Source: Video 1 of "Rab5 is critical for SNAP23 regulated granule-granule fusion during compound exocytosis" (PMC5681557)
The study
The authors use RBL-2H3 cells, a cultured mast cell line, to study how secretory granules release their contents by exocytosis after the IgE receptor is triggered, and test the roles of the small GTPase Rab5 and the SNARE protein SNAP23.

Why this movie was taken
It is the control recording. Cells were transfected with NPY-mRFP (a granule marker) and the control vector pSilencer, loaded with FITC-dextran for 48 h, sensitised with anti-DNP IgE, and given antigen (DNP-HSA, 50 ng/ml) at t=0. FITC-dextran is taken up into granules; it is quenched at acidic granule pH, brightens when the pH rises, and is lost as the dye leaves into the medium. Single panel, black-red-yellow-white intensity scale, apparently the FITC signal; whether NPY-mRFP is also shown is not stated. Leica SP5 confocal, live; stated interval 5 s. Printed clock runs from 0 to about 9 min 54 s. Scale bar 5 µm.

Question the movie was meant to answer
After antigen, where and when does the FITC signal change, and what are the size, brightness and duration of any changes?

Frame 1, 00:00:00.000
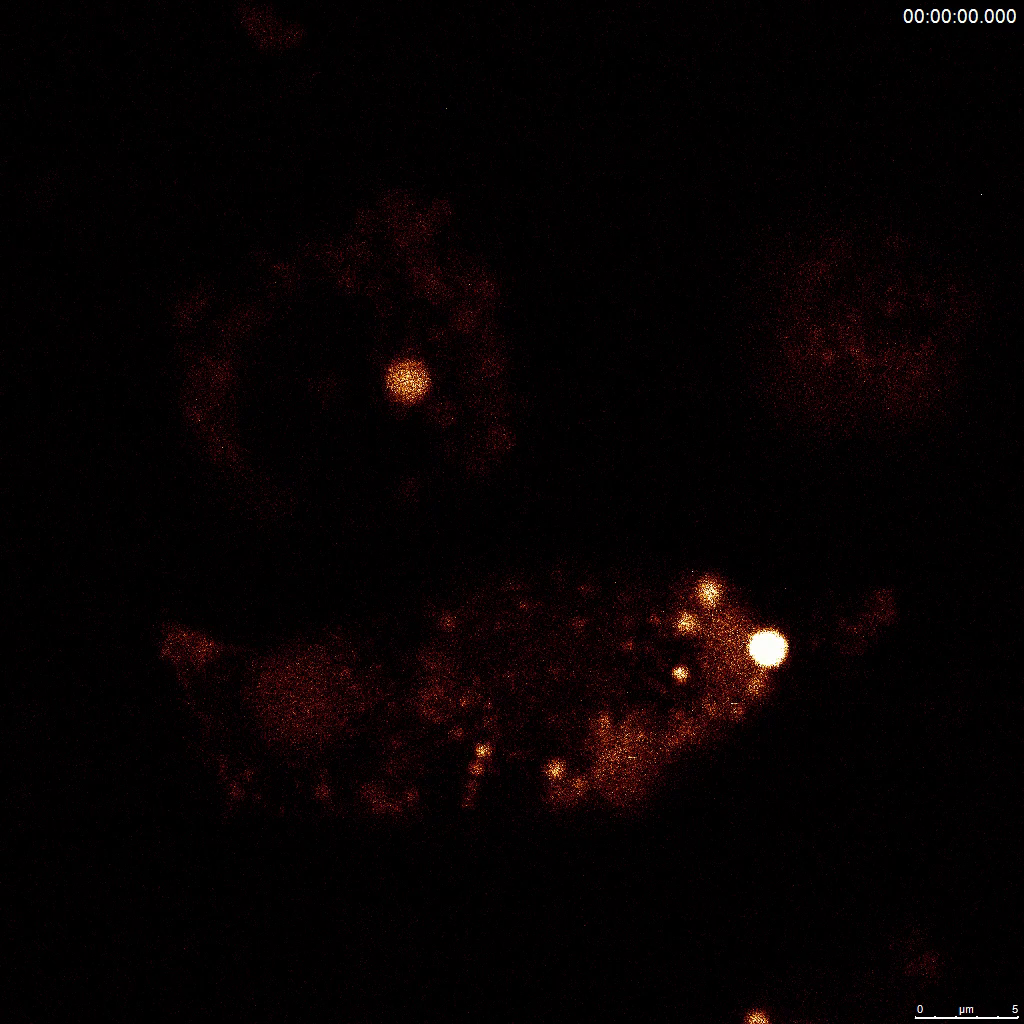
These are RBL-2H3 mast cells, which store histamine, serotonin and proteases in acidic secretory granules made from lysosome-related compartments. Antigen crosslinks IgE bound to FcεRI, and the resulting kinase and calcium signalling drives SNARE-mediated fusion of granules with the plasma membrane. Granules may also fuse with each other, either before or during release, making larger compartments; Rab5 and SNAP23 are being tested in this machinery, and this control cell sets the baseline. FITC-dextran reports lumenal pH: a fusion pore lets protons out and the dye brightens, then dims as it escapes.

At antigen addition, the elongated cell holds mostly dim puncta, as expected for dye quenched in closed, acidic granules. It also holds two unusual compartments. In its broad part lies a dim, evenly filled round body about 4.5 µm across, with a dark margin, which could be a giant granule full of quenched dextran; at that size it is too small to be the nucleus, but one frame cannot prove its identity. At the tapered end, a round compartment about 2 µm across saturates the scale, so its lumen must be less acidic, unusually rich in dye, or both; it could be an enlarged granule or a neutral endosome. A rounder neighbouring cell has a similarly sized but dimmer compartment, so large vesicles probably exist before stimulation. The remaining faint haze may be quenched or out-of-focus granules, or autofluorescence.

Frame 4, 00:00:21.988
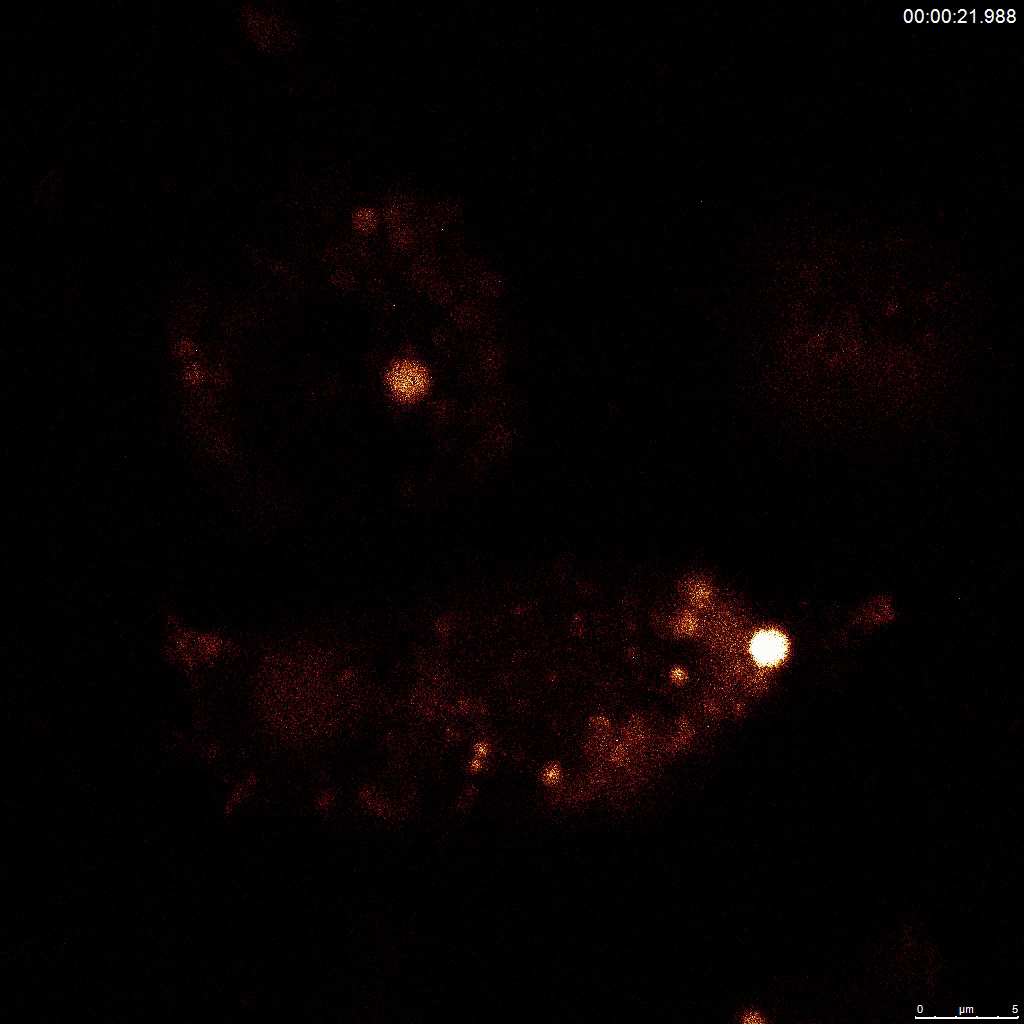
Neither cell shows a clear release event in the first 22 s after antigen, which fits a lag while FcεRI signalling builds up calcium and primes fusion; in other RBL studies, degranulation usually takes tens of seconds to minutes to start. The large compartment at the tapered end keeps its size and stays saturated, so its dextran is not escaping quickly. It is probably sealed, though a narrow pore or a modest loss hidden by saturation remains possible.

Two granules near it dim and blur progressively while shifting slightly, but neither brightens first as an opening, deacidifying granule should. Because smaller granules and the surrounding haze also fade, slight focus change or bleaching explains this better than exocytosis. In the rounder neighbour, a small spot near the cell edge becomes brighter in the latest frame, with a weaker change at another edge. These could be early pH rises or granules moving into focus; whether they persist or fade should help decide.

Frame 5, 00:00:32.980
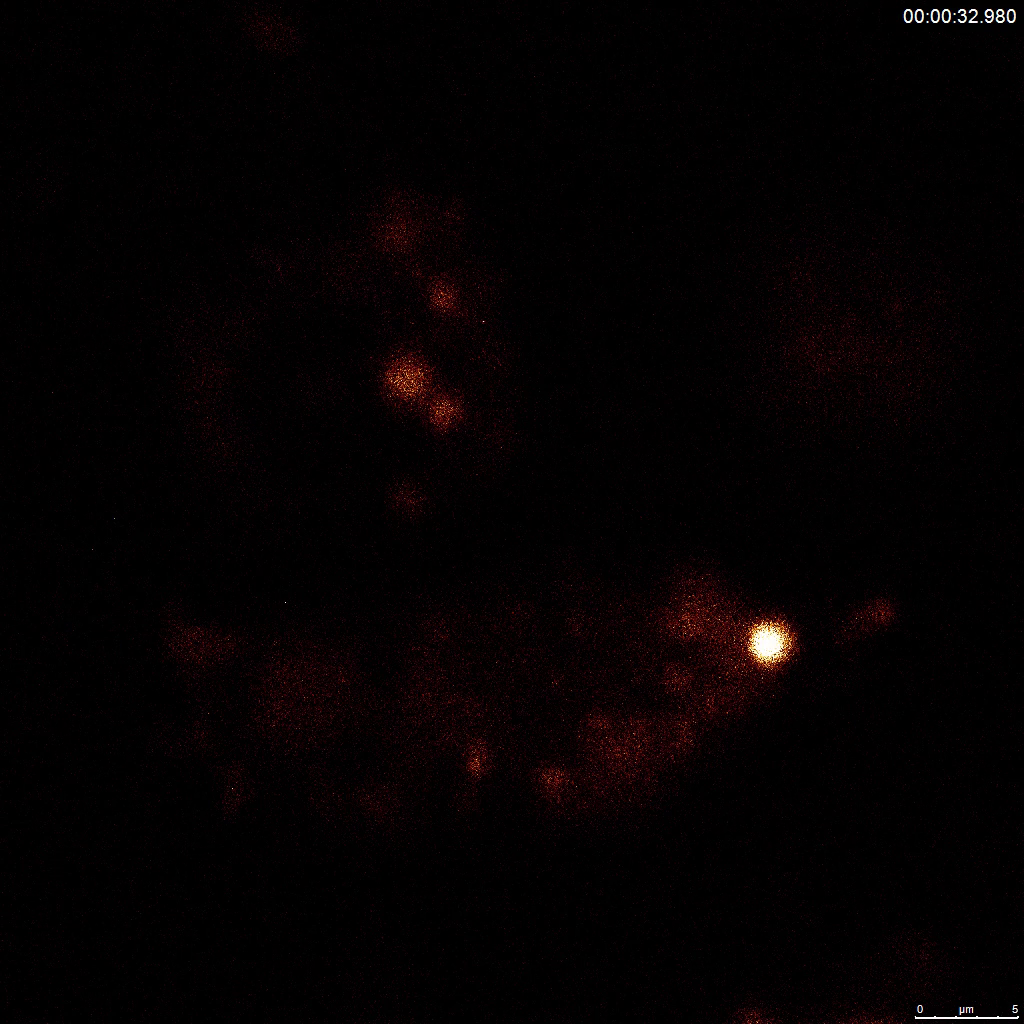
Most of this interval's change looks like a focus shift, not secretion. Granules throughout the elongated cell dim and blur together, whereas exocytosis should make individual granules flash at separate times. The large compartment at the tapered end also softens: its saturated core shrinks but a wider halo surrounds it, as expected when a sphere leaves the focal plane. Its dextran is still mostly inside, so there is no sign of rapid emptying, though a small loss cannot be excluded.

The rounder neighbour differs. Its two earlier edge spots have faded, while several dim spots of about 1–2 µm appear, one right beside its large compartment. Since these brighten while most other granules dim, some could be granules whose lumen has lost acidity, perhaps through an early fusion pore. However, they are blurred, and the same focus shift could simply have revealed granules at another depth. Brightening in place followed by loss, with steady neighbours, would favour release.

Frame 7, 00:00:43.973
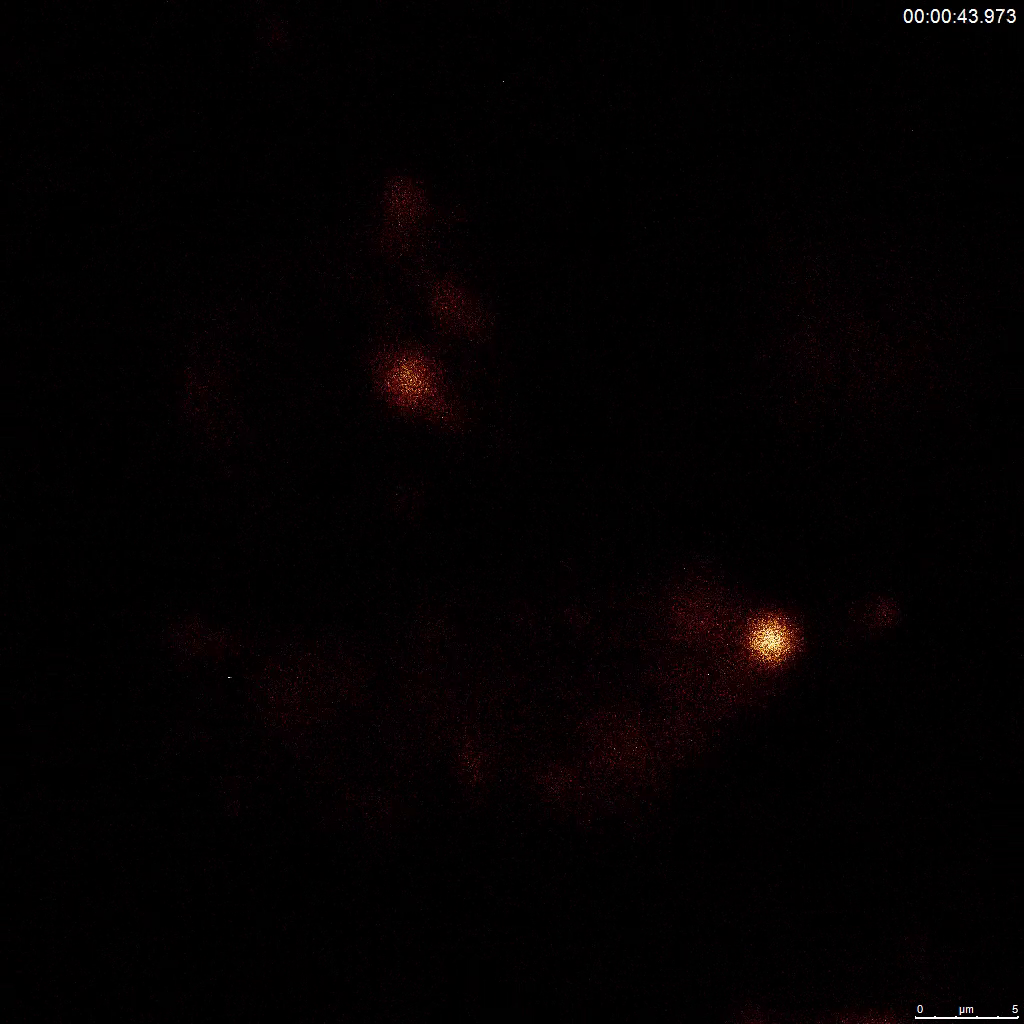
At about 44 s neither cell shows a granule release I can separate from the continuing loss of focus. The large compartment at the tapered end has fallen below saturation, but it stays round and slightly broader, while granules and haze in both cells, and in the faint cell nearby, dim together. A fusion pore would act on one granule, whereas a shift in depth affects them all. Bleaching may add to the dimming but would not broaden the compartment. Some dextran could be leaving it through a narrow pore, though no cloud of dye appears outside the cell.

In the rounder neighbour, the spot beside the large compartment has faded to a faint tail, and the lowest spot has nearly gone. Brightening then loss could resemble release, but the shared dimming weakens that reading. The upper two spots persist, blurred and slightly displaced, so they probably remain closed. The cells are probably still in the signalling lag.

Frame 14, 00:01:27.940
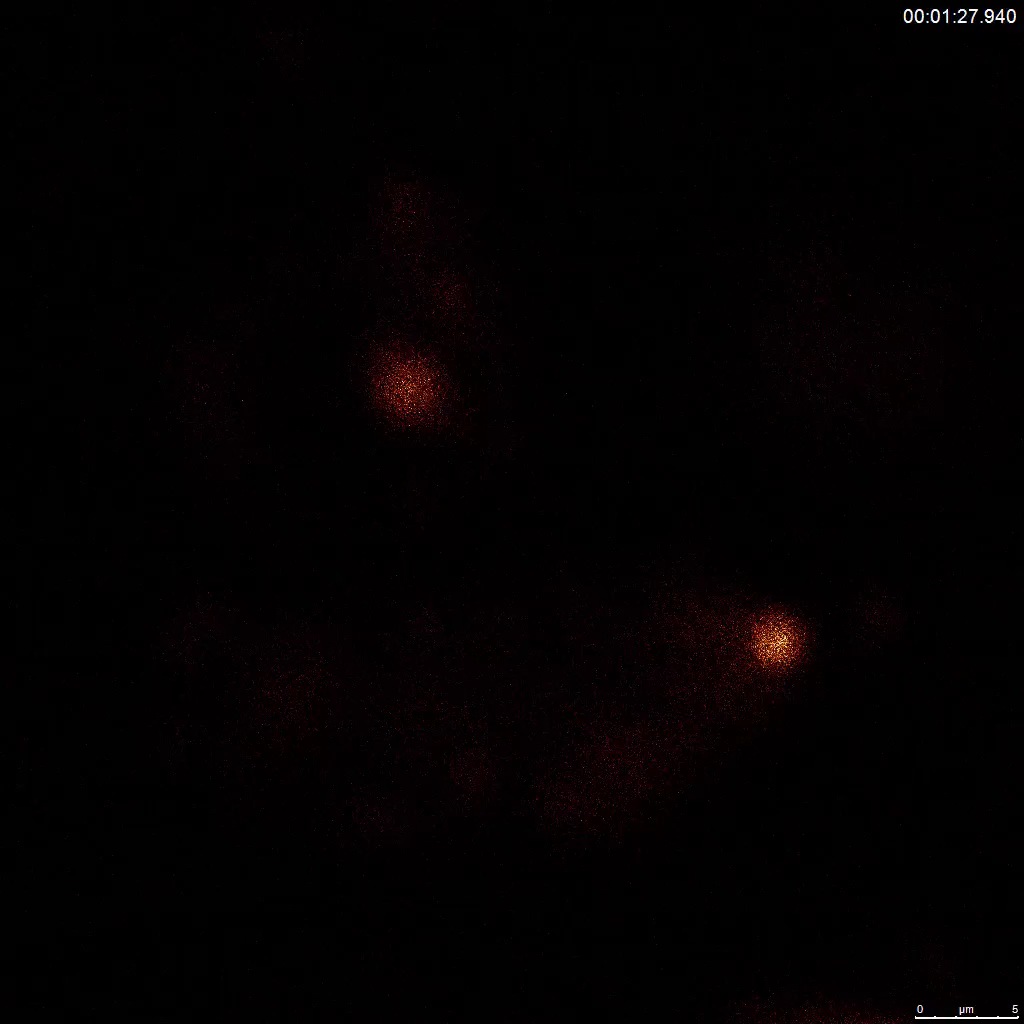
By 88 s neither cell has produced a granule flash I can identify, so the response is probably still in its signalling lag, though 11 s sampling could miss a brief event. The large compartment at the tapered end dims mainly before about 66 s, then holds steady. A fully open pore should keep draining it, so most of its dextran is probably still sealed inside; defocus and bleaching can explain the loss, although a transient pore that resealed is possible.

In the rounder neighbour, the large compartment becomes broader and rounder, and the faint tail beside it is no longer separate by about 66 s. The adjoining granule could have fused with it, which would fit granule–granule fusion, but blur could equally merge the two, and no brightening marks the moment. The upper two granules fade gradually along with the general haze, without first flashing, so their loss is weak evidence for secretion.

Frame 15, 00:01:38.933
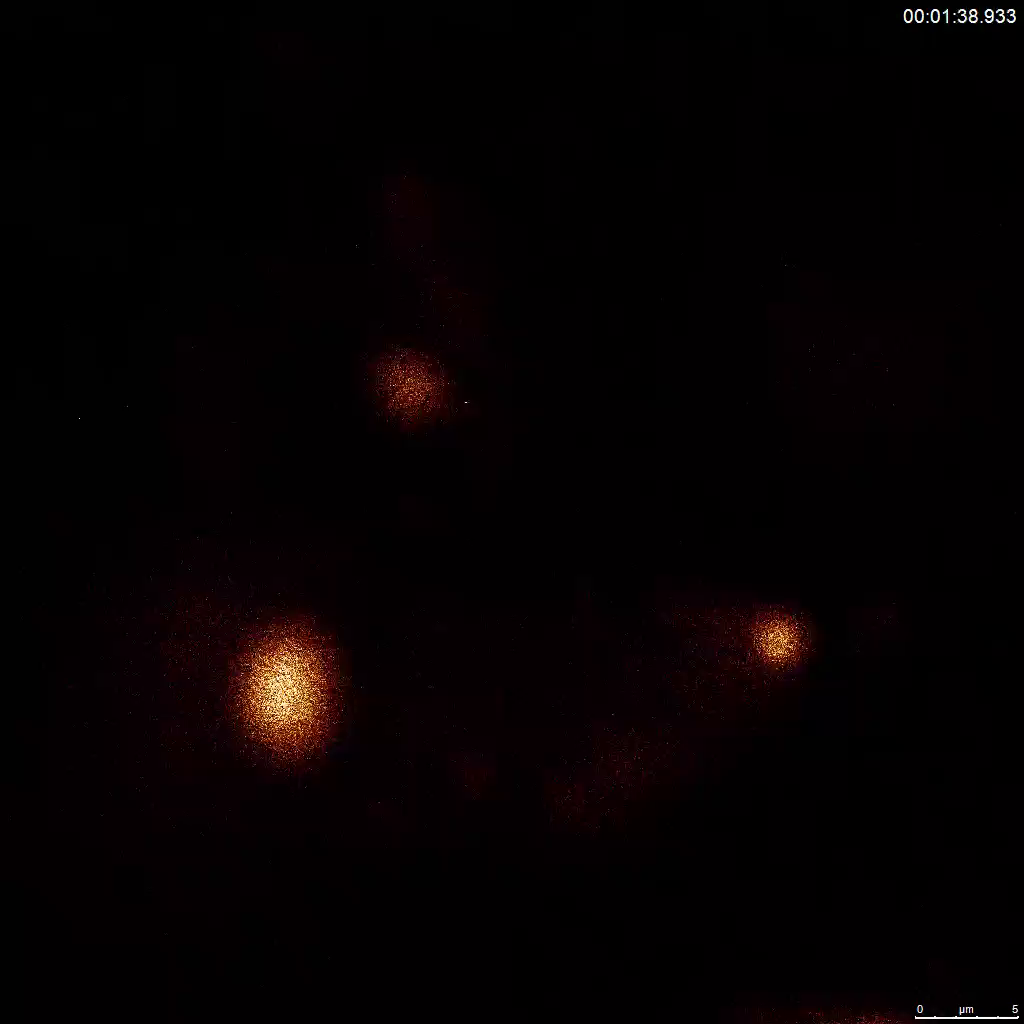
The first convincing release event starts between 88 and 99 s, ending the visible signalling lag; in other RBL-2H3 work, secretion pulses were first detected about 90–120 s after antigen (PMC6048188). In the elongated cell's broad part, the dim round body seen since antigen addition becomes the brightest structure in the field, about 3 by 4 µm at half brightness and up to 6 by 7 µm including its blurred edge. The two bright older compartments stay in place and do not brighten much, so a focus shift cannot easily explain it. More likely, a fusion pore opened, protons escaped, and previously quenched FITC-dextran lit up.

Because a body of about this size was already there, the pore probably opened into one pre-existing giant granule. Several granules fusing before release (multigranular exocytosis) could have built it, but no such fusion is seen here. A faint glow also appears for several micrometres around the cell while distant medium does not change; this could be dextran spreading out, though glare from the bright body may add to it. A bright vesicle drifting in is unlikely at so close a match in place. Subsequent dimming in place would confirm dextran loss.

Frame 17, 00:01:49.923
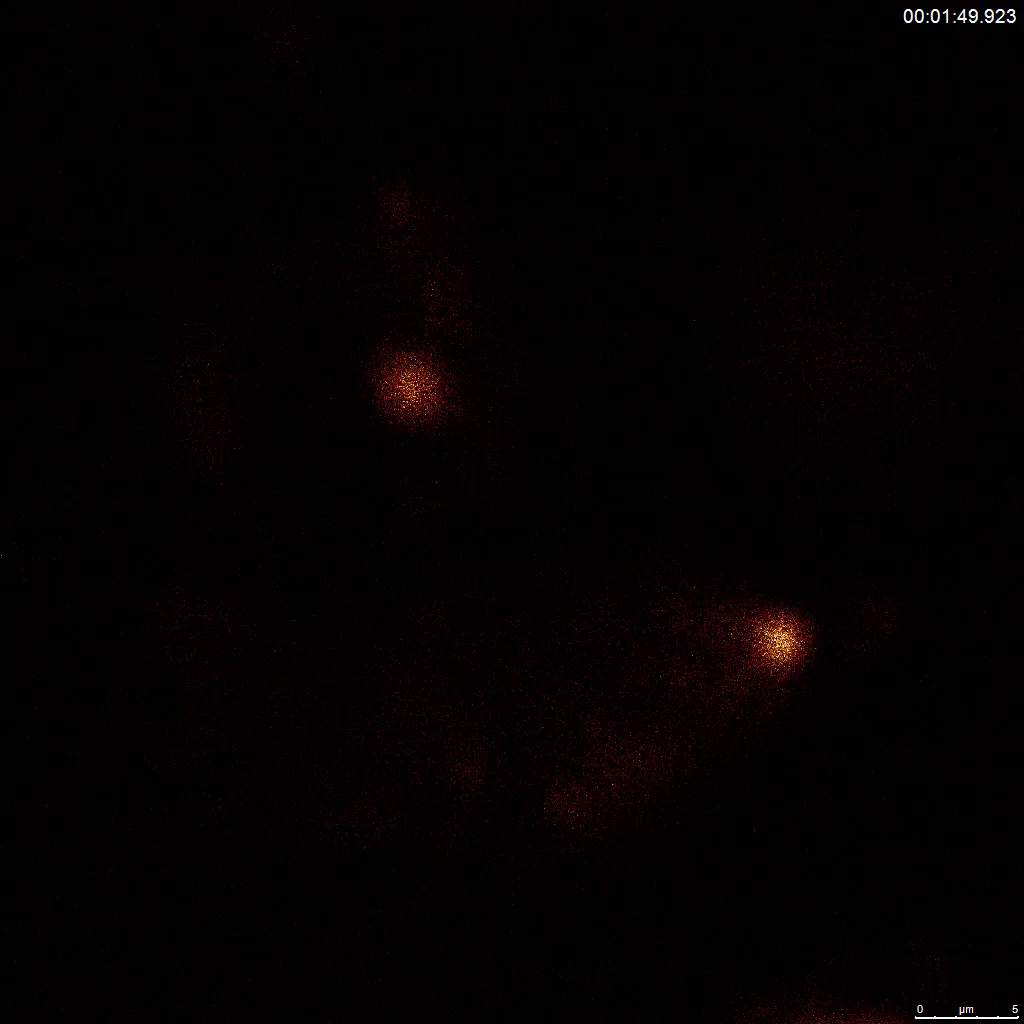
The release event now completes: the round body that lit up by 99 s has gone by 110 s, leaving its site darker than it was before the flash, with about half the signal of 88 s, although haze elsewhere in the cell has not dropped. This supports the exocytosis reading strongly. A fusion pore neutralised the lumen, then became wide enough for even the formerly quenched dextran to escape into the medium. The faint glow around the cell has also nearly disappeared, as expected for released dye dispersing. The whole flash fits within about 22 s, between the frames at 88 and 110 s, and could be much shorter.

The large compartments at the tapered end and in the rounder neighbour stay put with similar brightness, so the loss is local rather than a focus or bleaching effect. Closing and reacidifying without dextran loss is unlikely, since it should have restored the dim body. Such rapid, complete loss fits one giant granule emptying as a unit; whether it formed by earlier granule–granule fusion is unknown.

The rounder neighbour's upper granules remain faintly visible, so they have not fully emptied.

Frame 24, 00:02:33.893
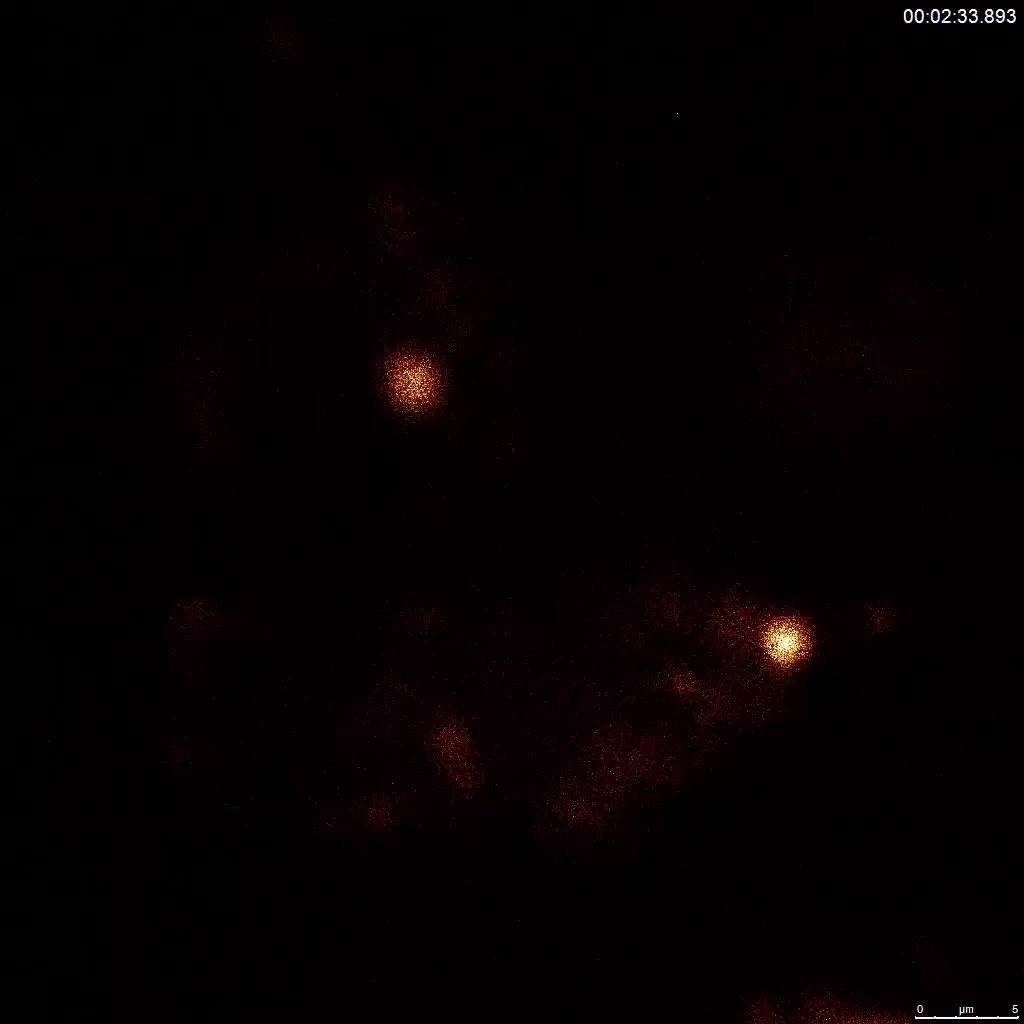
No second release flash is visible between 110 and 154 s, so secretion here looks intermittent, although an event shorter than the 11 s sampling could be missed. The elongated cell's large compartment steadily brightens until its centre is again near saturation, and the rounder neighbour's compartment tightens from about 2.1 to 1.8 µm; small granules near the tapered end regain definition. This shared recovery fits a return toward focus rather than fusion pores opening across two cells. It also shows that the earlier dimming was largely reversible: the large compartment has kept most of its dextran and is probably still sealed, which makes leakage or heavy bleaching less likely. The giant body that flashed is the exception: its site stays dark while other structures come back, so it has really lost its dextran.

Another possible exception is a spot in the elongated cell's broad part. It becomes clearer mainly in the last 11 s, as an elongated body about 2 by 3 µm. It could be adjacent granules, a fused compartment or an early pH rise, but refocusing could also reveal it. A further local rise followed by loss would favour exocytosis.

